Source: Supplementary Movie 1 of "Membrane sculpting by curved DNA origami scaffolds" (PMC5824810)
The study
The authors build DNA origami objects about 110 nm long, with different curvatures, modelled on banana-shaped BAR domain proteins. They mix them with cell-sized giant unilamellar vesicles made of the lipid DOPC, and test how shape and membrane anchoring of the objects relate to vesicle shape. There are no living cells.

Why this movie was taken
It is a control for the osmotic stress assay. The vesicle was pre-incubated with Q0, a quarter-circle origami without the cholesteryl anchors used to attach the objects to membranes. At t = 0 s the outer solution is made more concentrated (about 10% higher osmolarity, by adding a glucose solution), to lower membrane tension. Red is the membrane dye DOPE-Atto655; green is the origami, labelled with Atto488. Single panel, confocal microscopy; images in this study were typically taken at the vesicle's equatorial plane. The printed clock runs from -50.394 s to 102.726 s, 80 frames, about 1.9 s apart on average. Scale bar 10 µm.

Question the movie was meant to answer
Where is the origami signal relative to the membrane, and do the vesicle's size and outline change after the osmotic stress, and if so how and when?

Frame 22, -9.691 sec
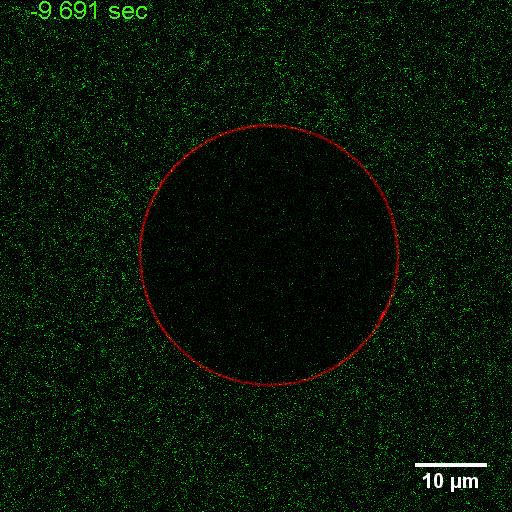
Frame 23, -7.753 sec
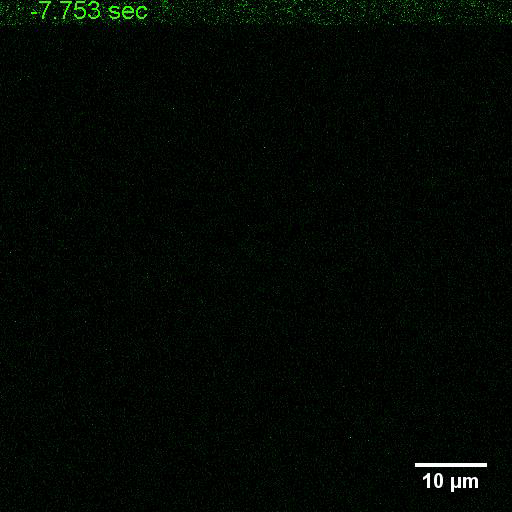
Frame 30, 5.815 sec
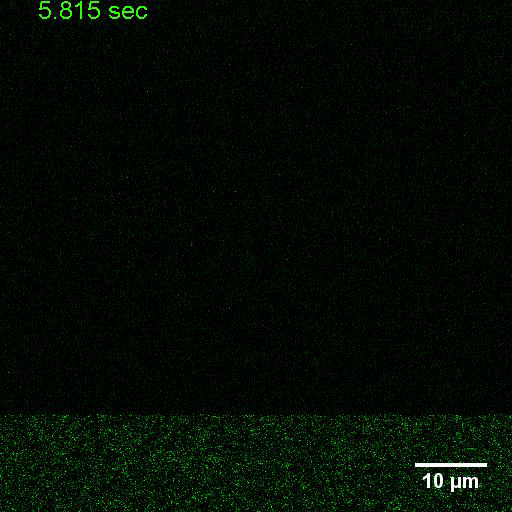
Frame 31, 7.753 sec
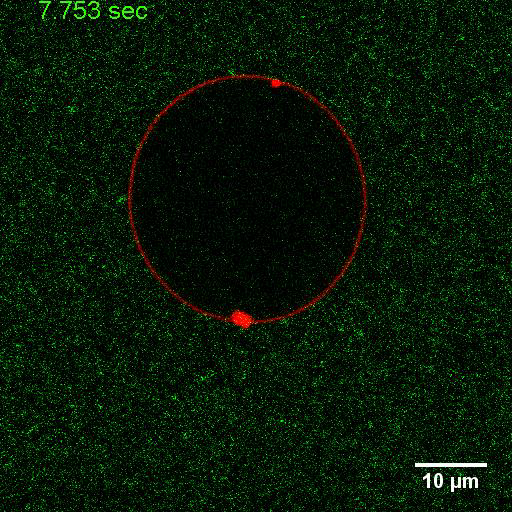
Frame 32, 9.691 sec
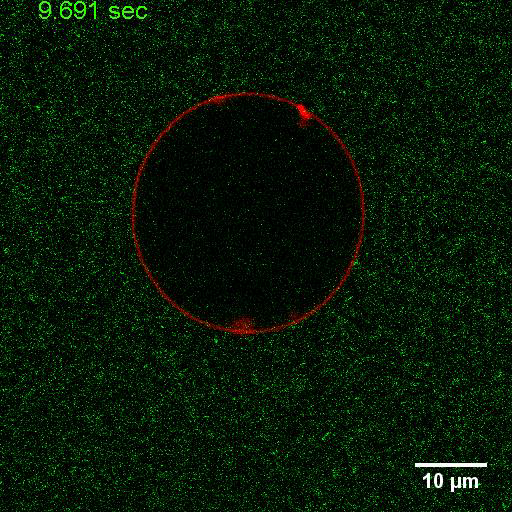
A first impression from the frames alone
Vesicle shrinks about four times more in volume than a 10% osmotic step predicts. Seen: the contour goes from 35.9 µm to a settled, sharp contour of about 30.9 µm. Follows if both are equators: about 36% less volume and 26% less surface, against about 9% volume loss for a well-mixed 10% step. Matching 36% would need roughly 1.5 times higher effective outside osmolarity. The outer Q0 signal falls by about a third over the same period, so the fraction of added solution near the vesicle may have been large. My earlier comparison with the study's bound-origami movies found similar narrowing, which argues for a property of the assay over a one-off focus error. Alternatives are a different vesicle after the gap, lost membrane, or a residual height error. This matters because the membrane slack available to the origami in this assay could be much larger than the nominal value.

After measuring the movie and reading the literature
Vesicles shrink far more than the stated step
After a nominal 10% rise in outside concentration, model vesicles lost 36-42% of their volume in 3 of 3 movies where it could be measured, instead of about 9%; why is untested, with poorly mixed added solution the most likely reason.

What cannot be settled comes first. These files hold no z-stack, no osmolarity measured at the vesicle and no uninterrupted view of the Movie 1 vesicle. The only dilution gauge, free Q0 origami, disagrees with the cause I favour.

What is seen is firm. The control vesicle goes from 35.88 to 30.96 µm, which for spheres is 36% less volume and 26% less area. The recipe (3 µL at 1000 mOsm/kg into 21 µL at about 575) gives a mixed step of x1.09, hence 8-9% of volume. Three of three measurable movies exceed this: 36, 42 and 40%. Movie 4 narrows too, but its outlines are irregular.

Could the later contour be off the equator? Movie 3 contains a focus excursion in which the contour shrinks and the ring broadens from 0.42 to 1.28 µm. By that calibration a 34.8 µm vesicle cut at 30.9 µm should show a 0.85 µm ring. Movie 1 shows 0.45 µm, as before the gap. The blurred dip near 30 µm is focus.

Is it the same vesicle? In Movie 1 that is inferred. Movie 2 keeps the same touching pair, and Movie 4 its pair's size ratio.

The paper's stills both support and temper this. Of 24 smooth vesicles in before/after pairs, 20 narrow enough to mean at least twice the expected volume loss. The median is about 28%, roughly three times nominal, and only 4 of 24 match Movie 1. The origami-free pair, the only one, agrees with the nominal step; two Q0 pairs do not. Pair identity is assumed and readings are by hand.

The cause is inferred. Movies 1-3 need x1.56, x1.72 and x1.68, between mixed (1.09) and undiluted (1.74) solution, so incomplete mixing near the well bottom fits, and the spread between vesicles fits it too. Against it, Q0 falls by only a third to 42%, is undiluted when shrinkage is already advanced, and keeps falling after the vesicle stops; no re-swelling follows. Slower diffusion of origami than glucose might explain this, untested. Transient leakage or a wrong stated osmolarity remain open.

The paper says 'minor shrinkage' and shows the pairs without measuring them. Deflated vesicles that stay round by storing area in buds or tubes are known (PMC10859933, PMC6081385). What remains is a caution: membrane slack in this assay was larger, and less uniform, than stated. An inert small dye in the added glucose plus z-stacks would decide the cause.

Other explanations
1. Off-equator section as the whole effect: about 3%. Width test excludes it in Movie 1; Movie 3 returns to 16.5 µm after a focus sweep. It does explain the 30 µm dip.
2. A different vesicle after the gap: about 5% for Movie 1; identity is inferred, not tracked (field dark in frames 23-30). Against: same ratio in Movies 2 and 3; Movie 2 keeps the same touching pair; Movie 4 keeps its size ratio (1.15, 1.14); most still pairs narrow too.
3. Solute or membrane lost through a transient pore, so more volume goes at the mixed step: about 15%. For: 5 of 40 control vesicles burst; interior green rises slightly (8.0-8.5 to about 9.0). Against: that rise is within background or glare; 20 of 24 stills narrow strongly, more than the burst rate.
4. Stock, base osmolarity or well volume not as stated: about 20%. A single wrong value would give one ratio; stills vary from x0.84 to x0.99, but preparations differ, so not excluded.
5. Pixel-size change across the gap: very unlikely; one scale bar, one stack.

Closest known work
PMC5824810 (source, opened): same movies; 'minor shrinkage', no comparison with the 10% step.
PMC10859933 (opened in passages): nearest outside paper. Sucrose-filled POPC vesicles in 100 to 140 mM glucose lose volume and pack excess area into buds, known ratio x1.4. Same response; differs in that the dose is stated and no origami is present.
PMC6081385 (opened in passages): DOPC/DOPG vesicles deflated slowly by evaporation, apparent area loss measured and stored in inward tubes.
PMC8785185 (opened in passages): DOPC vesicles turn prolate on glucose addition, unlike the round outline here.
PMC8252472: abstract only.
Left as new: only the mismatch between stated and realised deflation in this origami assay; none of 8 searches found it reported, which is not proof of absence.

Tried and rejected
Residual height error as main cause: rejected. Bleaching for the Q0 fall: rejected. Q0 dilution as an osmolarity gauge: fails in size and timing. Ring brightness as a test of area loss: does not discriminate; Movie 3 green rises x1.44 against an area factor of 1.41, but red there rises x1.6, Movie 1 red only 6%, and Movie 2 green falls 3%. Movie 4 ring fits jumped between vesicles; mask areas used instead. Re-swelling after mixing, a prediction of local over-exposure: looked for, not seen.

